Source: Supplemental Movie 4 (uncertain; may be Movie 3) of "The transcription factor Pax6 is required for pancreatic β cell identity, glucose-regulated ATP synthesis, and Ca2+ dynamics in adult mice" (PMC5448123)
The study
The authors delete Pax6 in adult mice by tamoxifen injection (floxed Pax6 with Pdx1CreERT), isolate the islets of Langerhans, and test β cell function. Littermates without Cre, also given tamoxifen, are controls.

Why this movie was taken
It most likely belongs to the calcium imaging. Intact islets are loaded with Fluo-2 (grey, brighter when cytosolic calcium rises) and filmed by spinning disk confocal at 35-36 °C. Movie 4 would be Pax6-deleted islets, Movie 3 controls; no genotype is printed. G3 and G11 presumably mean 3 and 11 mM glucose. Single panel; no scale bar or clock. The stated calcium imaging rate is 0.5 Hz (one frame per 2 s); playback appears to repeat frames. The ATP/ADP probe Perceval (0.2 Hz) was used in other movies and cannot be fully excluded.

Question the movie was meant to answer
Does the signal in islet cells change when glucose is changed, and if so when, where, and with what timing between cells?

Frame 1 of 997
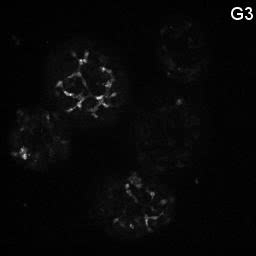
Five mouse islets lie in this field, each a cluster of mostly β cells with α, δ and capillary endothelial cells among them. In a normal β cell, glucose enters through GLUT2 and is phosphorylated by glucokinase, and its metabolism raises ATP/ADP. This closes K-ATP channels, the membrane depolarises, and calcium enters through voltage-gated channels to trigger insulin release. Connexin-36 gap junctions link neighbouring β cells, so healthy islets tend to oscillate together. The experiment asks whether this chain works in control β cells and in β cells that have lost Pax6, a factor that maintains β cell identity; which of the two is shown here is not printed.

At G3, presumably 3 mM glucose, the β cells appear to be at rest: most of each islet's interior is barely above background, as expected if open K-ATP channels hold the membrane polarised and Fluo-2 reports low calcium. The brightest signal is a thin, branching network in one islet, with fragments in another. It runs around dark, cell-filled territories, which suggests capillary endothelium that has taken up dye, though dye trapped between cells or elongated non-β cells could look similar. A small bright cluster at another islet's edge could be active α cells or damaged cells. One frame shows brightness, not activity, so this is only the baseline.

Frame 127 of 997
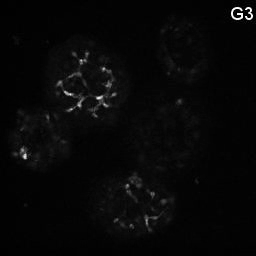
The β cell mass stays at rest in 3 mM glucose: the mean signal of every islet is flat, with no sustained rise and no wave spreading from cell to cell. This fits K-ATP channels that are still open enough to keep calcium channels shut. It does not distinguish control from Pax6-deleted islets, because both could be quiet at low glucose.

A few single cells are nevertheless active. In the smallest islet, a rim cell more than doubles its brightness near frames 41 and 83, and its neighbour does so near 51 and 111-119, each event fading within several frames while the rest of the islet stays dark. Scattered cells in the network-bearing islets also flare once or twice. Such isolated, repeatable transients are calcium spikes rather than noise. They probably come from α cells, which are often active at low glucose, or from weakly coupled β cells; nothing here marks cell type.

The branching network keeps its shape and nearly its brightness, so it is probably a standing store of dye, in capillary endothelium or between cells. The bright cluster at the edge of one islet is also steady, which makes spiking α cells less likely there and dye-laden or damaged cells more likely.

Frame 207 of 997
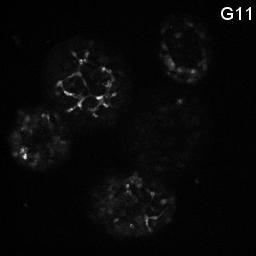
Raising glucose to 11 mM, labelled from frame 181, first lowers calcium slightly and then raises it, islet by islet. Before any rise, the bright-cluster islet dims by about 9% and the fragment-bearing islet by about 7%, less in the others, while the network branches barely change. In isolated β cells such a dip often precedes the rise and has been attributed to ATP-driven SERCA pumping calcium into the endoplasmic reticulum (PMC4180459); that is a plausible cause here.

The smallest islet then switches on at frame 193. Its rim cells all reach half of their rise by about frame 195, and the islet is near its plateau by 199, so they cross threshold almost together, as expected of cells coupled by gap junctions. The fragment-bearing islet follows at 203, beginning on the side nearer the bright-cluster islet, and the bright-cluster islet at 205; both are still climbing. If each frame is one 2 s sample, these delays are about 24, 44 and 48 s, and combine solution exchange with the time needed to metabolise glucose and close K-ATP channels.

The rim cells are probably outer β cells; the dark core may be poorly loaded. The full-network and central islets have not yet risen. Glucose sensing clearly works in this preparation, whichever genotype it is.

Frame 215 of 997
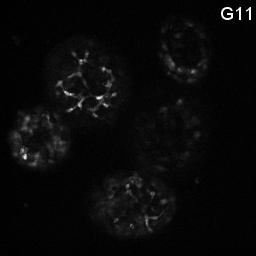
The two remaining islets now answer 11 mM glucose, so they were late rather than unresponsive. The full-network islet starts first, at frame 209: the cell-filled territory around its branches brightens faintly but steadily, while the branches do not. The central islet stays dark until the last frame, when several separated cells around its periphery brighten together, mainly on the side away from the bright-cluster islet. Such a joint onset suggests that this islet is crossing its depolarisation threshold as a coupled unit, with the dark cells between them poorly loaded, weakly responding or slightly later.

In the islet with the bright cluster, calcium climbs steeply: its mean signal goes on rising through the whole interval as cells on the side away from the cluster join in and patches already lit strengthen. The rim-lit islet holds its level, suggesting that calcium entry and extrusion are briefly in balance there.

The full order, rim-lit, fragment-bearing, bright-cluster, full-network, central, spans only about 22 frames. Since all share one bath, the differing delays probably reflect local solution exchange plus each islet's own metabolic and K-ATP threshold.

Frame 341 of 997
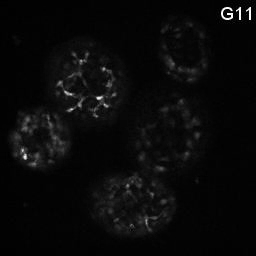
The central islet completes its recruitment early in this interval and then stays active. Most of its cells pass half of their rise between about frames 217 and 226, with the side facing the bright-cluster islet roughly four frames behind the opposite side. This fits depolarisation sweeping quickly through a coupled islet, although a local delay in solution exchange could look similar.

The full-network islet responds more slowly and unevenly. Its territory keeps brightening until about frame 300, and individual cells among the branches switch on one by one, some only near frames 265-315. Weak dye loading, weaker coupling or cells near threshold could all produce this.

The bright-cluster, central and rim-lit islets reach an early peak by about frames 215-240, then settle a little lower onto a sustained plateau, while the fragment-bearing islet holds its level. K-ATP channels probably remain closed, with calcium entry through voltage-gated channels balanced by extrusion and uptake into stores. No islet-wide off phase appears. One cell at the edge of the bright-cluster islet, beside the full-network islet, instead pulses about ten times on its own. It is probably a non-β cell or a poorly coupled β cell.

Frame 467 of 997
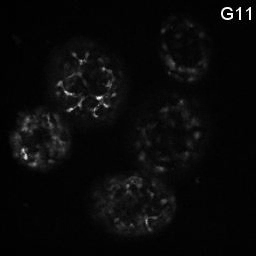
All five islets hold their calcium plateau in 11 mM glucose, with no return to baseline. The mean signal of each changes by only about 1-2%, so K-ATP channels are probably still closed and voltage-gated entry is still offsetting calcium removal. The outer cells stay lit in the rim-lit, central, bright-cluster and fragment-bearing islets, and the full-network islet keeps the weaker elevation of its cell-filled territory.

Any sag is local: an occasional cell, such as one at the edge of the central islet away from the bright-cluster islet, dims by about a sixth while its neighbours hold. That is no sign of a falling drive to the whole islet; a single cell could be inactivating its channels, extruding calcium faster or moving slightly out of the plane.

No islet switches off and on as a unit. Under this flat mean, scattered single cells do pulse repeatedly: two on the rim of the rim-lit islet, one at the edge of the bright-cluster islet, and several among the network branches. They run independently, so they are probably α, δ or loosely coupled β cells. The network branches change little, again favouring standing dye over glucose-driven calcium.

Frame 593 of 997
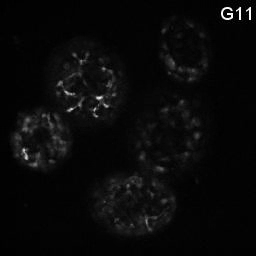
All five islets remain on their calcium plateau in 11 mM glucose, with no shared return to baseline. The same outer cells stay lit in the rim-lit, central, bright-cluster and fragment-bearing islets, and the full-network islet keeps its weaker rise. This suggests that metabolism is still keeping enough K-ATP channels closed to sustain depolarisation, with calcium entry roughly matched by extrusion and store uptake. The mean levels barely change, which fits a steady state better than progressive bleaching of the cells.

Mouse β cells stepped from 3 to 11 mM glucose typically show an initial rise followed by oscillations with a period of 1-2 min (PMC11952499). None of these islets has yet shown an islet-wide off phase; only scattered single cells pulse, out of step with their neighbours. A long first plateau before oscillation is compatible with strong, sustained depolarisation, and does not by itself reveal the genotype.

The standing dye is beginning to fade: the bright cluster loses about a fifth of its peak brightness, and the network branches dim by about 6% on average, while the cells around them do not. Dye loss, bleaching of the brightest structures or slow movement could explain this; a fall in β cell calcium could not.

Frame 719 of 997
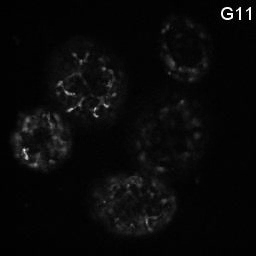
Three islets begin to oscillate in 11 mM glucose. The central islet dips and recovers three times, near frames 607, 643 and 681, and is falling into a fourth dip now. Its cells dim together on opposite sides, the dips recur every 36-40 frames, and they deepen from about a quarter to nearly half of the glucose response. The fragment-bearing islet does the same near 657 and 693, and the full-network islet more weakly near 665 and 719. If each frame is 2 s, the central period is about 75 s, within the 1-2 min reported for mouse islets at 11 mM glucose (PMC11952499).

Within an islet the off phases are shared, as expected if gap-junction-coupled cells repolarise together, probably as K-ATP channels reopen or calcium-activated potassium current builds. Different islets dip at different moments, which excludes a change in bath glucose or illumination. The branches of the full-network islet keep their brightness through its dips, which argues against a focus shift. The rim-lit and bright-cluster islets show no islet-wide dip.

In the full-network islet, one bright branch segment loses about two thirds of its brightness between about frames 600 and 640 and stays dim while adjoining branches persist. That is a one-way loss, unlike the oscillations: dye escaping, a cell dying or a process moving out of the plane could cause it.

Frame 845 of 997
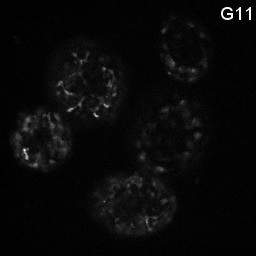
The central, fragment-bearing and full-network islets keep oscillating in 11 mM glucose. The central islet recovers from its dip within several frames and then dips again near frames 763, 799 and 837, each time losing about two fifths to half of its glucose response across all its lit cells at once. The fragment-bearing islet dips near 737 and 811, and the full-network islet near 783 and 837. Brief shared repolarisations, with K-ATP or calcium-activated potassium channels opening and then closing again, would produce this pattern: long active phases broken by short silent ones.

The dips repeat and belong to one islet at a time, apart from an occasional coincidence such as 837, so each islet runs its own pacemaker and coupling does not extend between islets. The rim-lit and bright-cluster islets stay elevated with no islet-wide dip, although single cells at their edges continue to pulse independently. Perhaps their drive exceeds the range in which the membrane can repolarise as a unit, but that is a guess.

In the full-network islet, a hooked segment loses its inner part by about frame 811 and keeps a bright tip, while nearby branches persist. Retraction of an elongated cell process, dye loss or a slight local shift could explain this; it does not follow the islet's calcium dips.

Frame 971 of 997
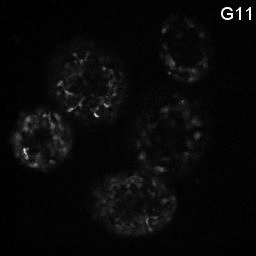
The central islet goes on oscillating in 11 mM glucose, but more slowly: its cells dip together near frames 893 and 961, so the interval lengthens from about 38 frames earlier to 56 and then 68. The fragment-bearing islet dips once near 863 and then stays up, and the full-network islet dips near 911. Each dip again takes the whole islet at once and is reversed within about 10-20 frames. Longer active phases between silent ones would fit slower build-up of whatever repolarises the membrane, such as falling ATP/ADP or calcium-activated potassium current, though the movie reports neither.

The rim-lit and bright-cluster islets hold their plateau without an islet-wide off phase. Outside the dips, the central islet has drifted down only slightly from its early plateau, so glucose is still driving sustained calcium entry.

The network branches continue their slow fading, while the tip of the hooked segment stays bright. Dye structures and cells thus change on separate schedules.

Over the movie, glucose raised calcium in all five islets, with staggered onsets and a long plateau. Coordinated oscillations followed in three of them. Without a matched genotype label, this cannot reveal what Pax6 does.

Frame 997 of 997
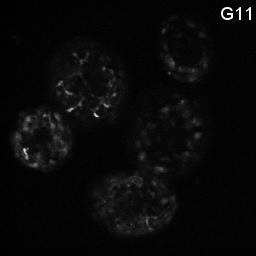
The recording ends with all five islets still raised in 11 mM glucose. The rim-lit, central, bright-cluster and fragment-bearing islets show no islet-wide dip in this short interval, so metabolism is probably still holding enough K-ATP channels closed to sustain calcium entry between off phases.

The full-network islet is the exception: its cell-filled territory falls over the last two or three frames, by about as much as in its earlier dips, while its branches and the other islets change much less. It has probably just begun another coordinated repolarisation, but the recovery that would prove this lies beyond the end.

The branches and the bright cluster, though dimmer than at the start, persist, still consistent with a dye store that does not follow glucose.

The movie therefore ends without a return to low glucose. It shows that calcium can rise, be sustained and oscillate within single islets, but not how quickly these cells would switch off when glucose falls, or whether the rise was enough to drive insulin release, which was not measured here.

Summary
Glucose metabolism in β cells raises ATP/ADP, closes K-ATP channels and depolarises the membrane. Calcium then enters through voltage-gated channels, and gap junctions help neighbours act together. At G3 (frames 1-179) the β cell mass of all five islets stayed quiet, although a few single cells spiked. G11 is labelled from frame 181. Calcium first dipped by about 3-9%, then rose islet by islet: rim-lit at 193, fragment-bearing 203, bright-cluster 205, full-network 209 and central 215. All five then held a plateau. From about frame 600 three islets oscillated. The central islet dipped nine times (607-961), the fragment-bearing islet five (657-863) and the full-network islet five (665-911), probably starting a sixth at the end. Cells within an islet dipped together, but islets ran on separate schedules. The rim-lit and bright-cluster islets showed no islet-wide dip. The bright branches faded independently, so they are probably standing dye. No clock is printed; at the stated 2 s per frame G3 lasted 6 min, the onsets took 24-68 s and the central period was first about 75 s. These times halve if the file doubles frames.

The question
Yes, the signal changes with glucose, in all five islets and mainly in outer cells. Onsets differ by up to 22 frames between islets, but within the rim-lit islet the cells rise almost together, and in the central islet most do so within about ten frames. The full-network islet recruits its cells more slowly. Later off phases are synchronous to within about two frames across the central and fragment-bearing islets, with a 1-2 min period like that reported for mouse islets at 11 mM glucose (PMC11952499). Oscillations faster than a few frames cannot be resolved, and there is no return to G3 to test reversibility. Single-cell spikes and short dips fit Fluo-2 much better than Perceval. The genotype remains open. The paper's other G11 recording shows mostly slower, less uniform responses, usually as bursts of separate spikes. If the other two files, which use G17, are the ATP movies, this would be the first of the calcium pair and so the control, but that rests only on file order.

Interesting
Three islets switch from plateau to coordinated oscillation after a long delay, and two do not. Slow metabolic or K-ATP adaptation, or a difference in drive, could explain this. The dips are certain, the cause is not. Image calcium with ATP/ADP or voltage, step glucose between 8 and 20 mM, and block connexin-36.

Scattered cells pulse on their own, some already in G3 and through islet plateaus. They could be α, δ or uncoupled β cells. Their independence is fairly certain, their identity is not. Stain the same islets for glucagon, somatostatin, insulin and Pax6.

The branching network fades piecemeal: one segment goes within about 40 frames, and the inner part of a hook is lost while its tip brightens. Dye-loaded endothelial processes could be retracting or losing dye; bleaching or movement could contribute. The fading is certain, the cause is not. Test with CD31 staining, z-stacks and a constant-G3 recording.

